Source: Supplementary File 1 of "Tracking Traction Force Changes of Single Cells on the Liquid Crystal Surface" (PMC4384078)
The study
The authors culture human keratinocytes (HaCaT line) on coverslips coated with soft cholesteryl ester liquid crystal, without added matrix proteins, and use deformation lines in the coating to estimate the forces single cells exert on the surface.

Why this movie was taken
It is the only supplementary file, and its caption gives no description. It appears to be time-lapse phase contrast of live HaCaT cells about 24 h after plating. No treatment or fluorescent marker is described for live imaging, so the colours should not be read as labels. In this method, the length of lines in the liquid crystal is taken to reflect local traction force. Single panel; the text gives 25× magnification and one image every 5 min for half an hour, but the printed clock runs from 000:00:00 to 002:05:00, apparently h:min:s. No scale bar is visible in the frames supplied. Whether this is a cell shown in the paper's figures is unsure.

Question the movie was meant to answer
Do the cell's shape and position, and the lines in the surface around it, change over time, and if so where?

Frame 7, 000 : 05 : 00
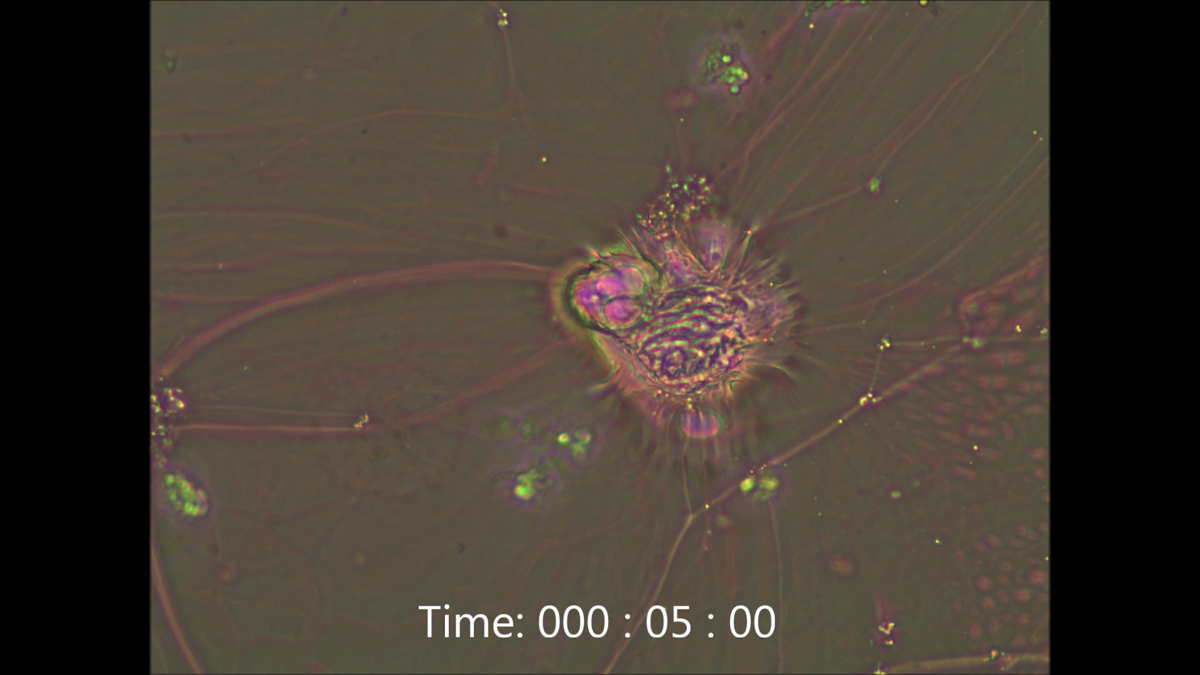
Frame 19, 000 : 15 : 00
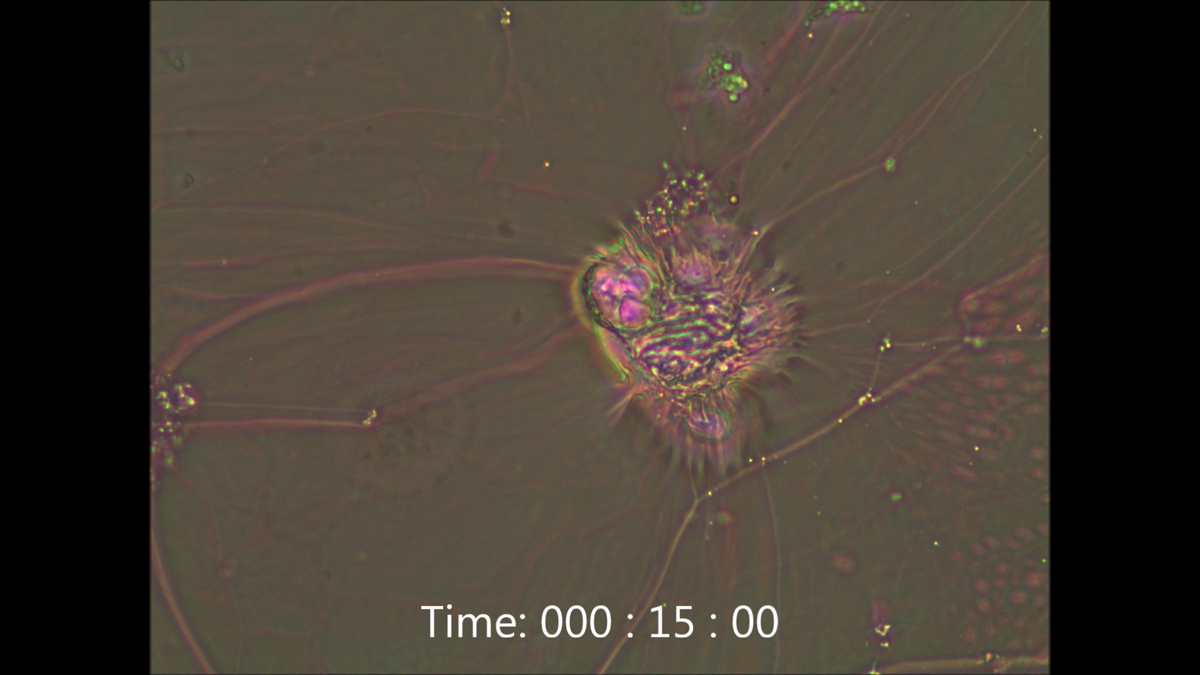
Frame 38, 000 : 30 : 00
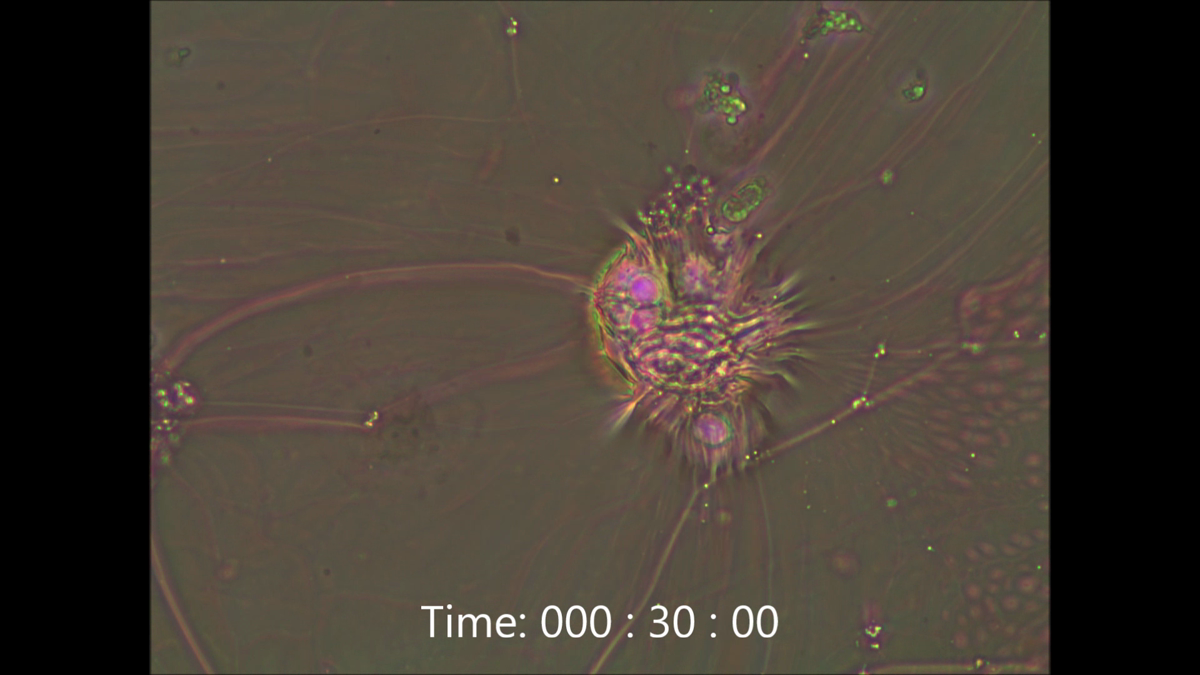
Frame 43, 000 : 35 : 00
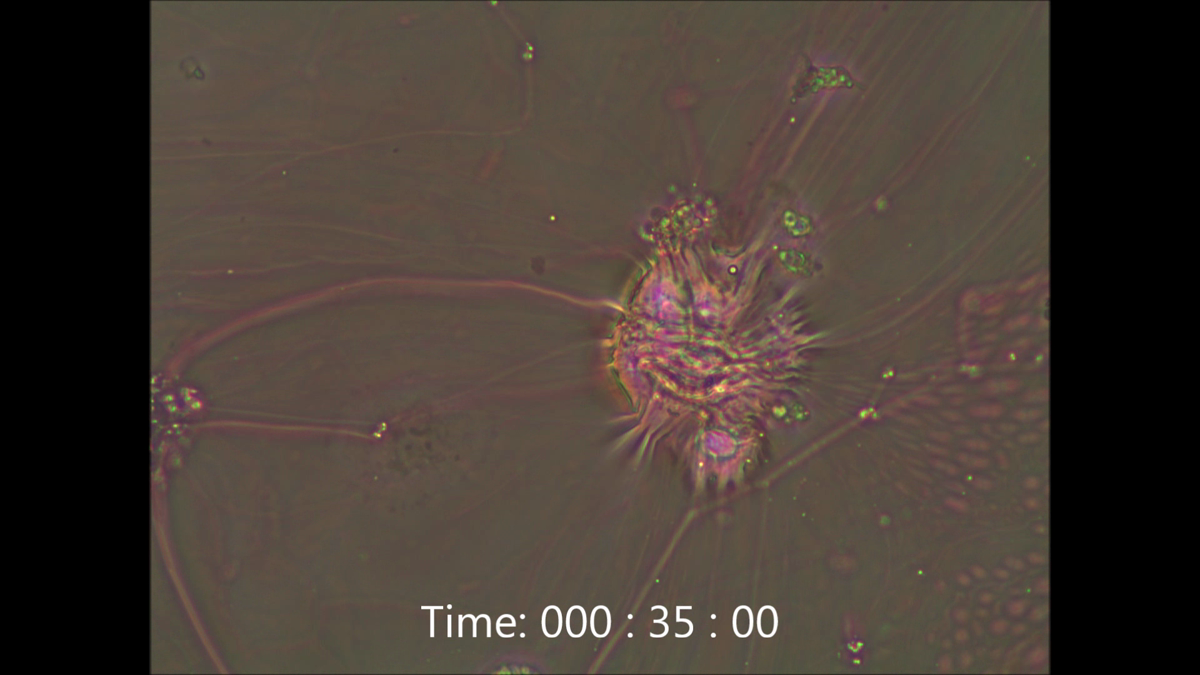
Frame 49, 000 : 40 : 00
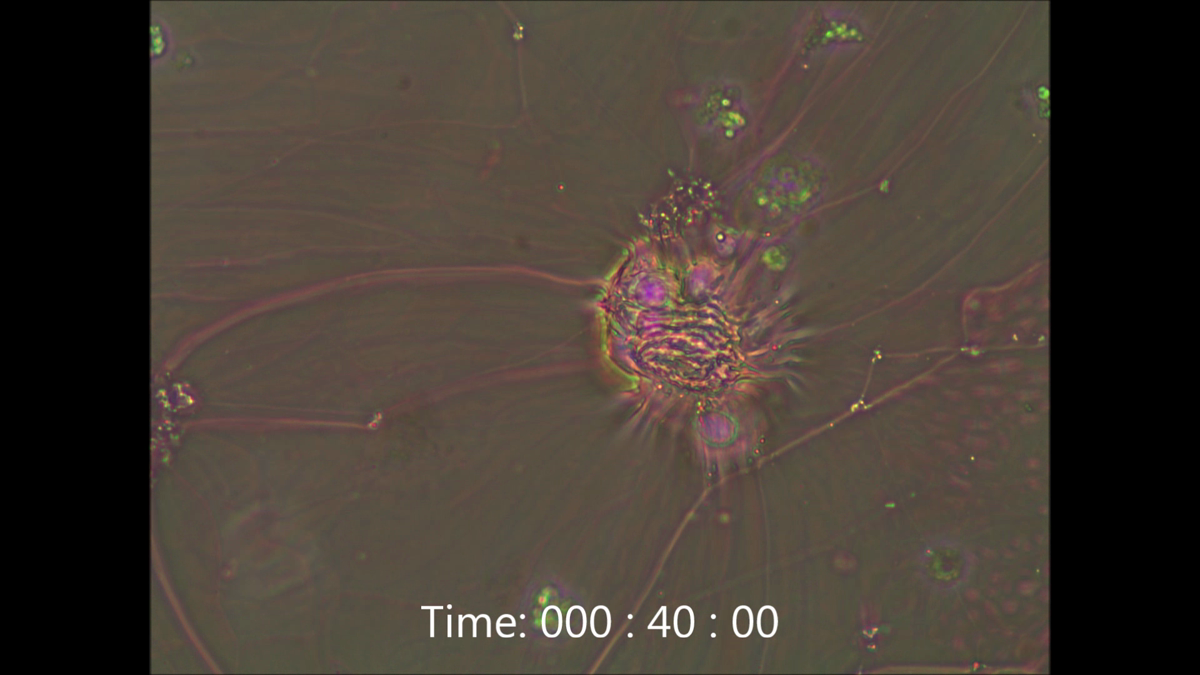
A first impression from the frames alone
Film is drawn inward without reversal and somewhat faster as it nears the cells, while edge folds come and go. Seen: in the trustworthy order (0:05 onward, ignoring the picture labelled 0:35), the upper-right cluster and the bare particle near it approach the group step after step. Nearby edge folds shorten, regrow and regroup over the same time. The cluster's approach looks faster in the second hour, when it is closer, than in the first half hour. Known: an elastic sheet under steady load should approach a fixed displacement, whereas fluid moving toward a contractile sink moves faster near the sink. Inference: the cholesteryl ester film may flow under sustained myosin-driven pulling. Fold length would then report current stress while displacement accumulates its history, which would complicate reading line length directly as force. Rising contraction on an elastic film is the main alternative.

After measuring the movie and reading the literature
Liquid-crystal film creeps one-sidedly toward a keratinocyte group
In one movie, two objects on one ridge of a soft liquid-crystal film were carried steadily toward a skin-cell group for up to two hours, but a third first moved away and the cause is untested.

Flow cannot be told from elastic loading here: that needs cell detachment or myosin inhibition, and the paper's only movie has neither. What follows is one group of keratinocytes on a soft cholesteryl ester film. The first reader proposed that the film flows inward without reversal, faster when nearer, while edge folds come and go.

Only 26 pictures exist. Those labelled 0:35 and 0:00 are misplaced and were dropped. Faint pink features out of the surface plane stay within a few pixels and serve as the drift reference. Against them the surface really moves. At the upper right, a granular cluster advances about 180 pixels and a dot on the same ridge about 235, neither reversing. Their separation grows from 46 to 74 pixels, shrinking in 1 of 20 steps. That stretch is not recovered during the movie; whether it would recover is unknown.

Two parts of the claim fail. Approach without reversal holds for 2 of 3 upper-right objects: the bare particle first moves 20 pixels outward. And the film is not drawn in from all sides. Of 42 automatically tracked points, those approaching the moving group are 3 of 3 at the upper right (two on the same cluster), 18 of 23 at the right, slowly, and 0 of 16 at the left. Much of the film simply travels with the group.

The later speed-up is real but its cause is open. At 225-275 pixels, cluster and dot approach at about equal speed some 35 minutes apart, as a steady sink predicts; at 300 pixels they do not. Both slow together around 78 minutes. Distance explains only 12-17% of step-to-step speed, and the remaining variation is shared (r = 0.95). A fluctuating pull fits best; uneven picture intervals remain possible.

Folds regroup by eye, but their texture follows film speed only weakly (r = 0.15 and -0.40, 17 steps). Fold length could not be measured.

The paper describes transient lines, reversible deformations and a viscoelastic material, but its five figures show no film displacement. The nearest opened paper shows inward, partly irreversible motion in fibre gels (PMC6472805); misreading viscoelastic substrates as elastic is also a recognised risk (PMC13335583). What is new is a description on this coating. My reading is viscoelastic creep under a varying pull plus group migration, likelihood about 0.55; rising contraction on an elastic film is the main rival.

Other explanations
1. Steady viscous flow in which distance sets speed. For: approach agrees at matched distance and different times (250 px: cluster 1.71@97 min, dot 1.74@62; 225 px: 1.72@112 and 1.64@77; 275 px: 1.35@80 and 1.28@43). Against: 300 px differs (1.29@62, 0.97@23); both slow together near 78 min; distance explains 12-17% of step speed and residuals still correlate at 0.95; in 15-min blocks distance and time fit almost equally (RSS 2.10 and 2.33 against 3.62 constant); bare particle and LR1/LR2 are much slower at similar distance. Likelihood 0.10.

2. Elastic film under rising contraction. For: speed changes shared in time; the bare particle's outward step. Against: 60% stretch over 105 min without recovery needs nearly continuously growing load. Not excluded. Likelihood 0.30, overlapping the best reading.

3. Group migration dragging the film. Contributes: the group moves about 0.38, 0.55 px/min (x, y), and left points keep pace with it. It cannot alone explain the cluster and dot, which gain 1.4-2.0 px/min on the group after 40 min.

4. Stage drift. Rejected as main cause; it adds jitter: far-film/dot step correlation falls from 0.76 to 0.31 after fixed-feature subtraction.

5. Uneven or mislabelled capture intervals. Credible contributor (0.25) to the shared steps and part of the speed-up: two stills are misplaced. Neither shown nor excluded.

6. Cluster sliding on the film: unlikely (0.05), as a separate dot and film patches move with it.

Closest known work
Nearest opened: PMC6472805. Cancer and endothelial cells draw collagen or fibrin inward in under an hour; displacement plateaus, and decellularization shows a large non-recoverable part. Same: inward, accumulating displacement of the substrate. Different: 3D fibre gels, recoil tested, plateau.

PMC4384078 (opened, source): same material and transient lines; no displacement tracking.

PMC13335583 (opened): elastic traction formulations can misinterpret forces on viscoelastic substrates; hydrogels and displacement fields, not line length.

PMC7334032 (opened): traction microscopy on viscoelastic polyacrylamide; no film transport.

PMC5635002 (opening only): cell forces irreversibly remodel collagen.

Left as new: only the description of one-sided two-hour film displacement on a cholesteryl ester coating, in one movie. I found no paper on it, but the authors' earlier rheology papers did not turn up in these searches.

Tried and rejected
Stage drift as the whole cause: fixed pink features. Radial sink: 0/16 left points approach the moving group, and 0/23 right and lower-right points approach a fixed centre. Distance as the sole cause of speed: 12-17% of step variation, regression not separable from time. Matching lab position gave mixed results. Uneven capture intervals: suggested by shared steps, not established after drift subtraction. Tracks not used: dot_r (locked on the image border), dotL, LR5, fork, pinkL, pinkR. Fold-length threshold hit its floor, replaced by annulus texture, which showed only weak relation to film speed.

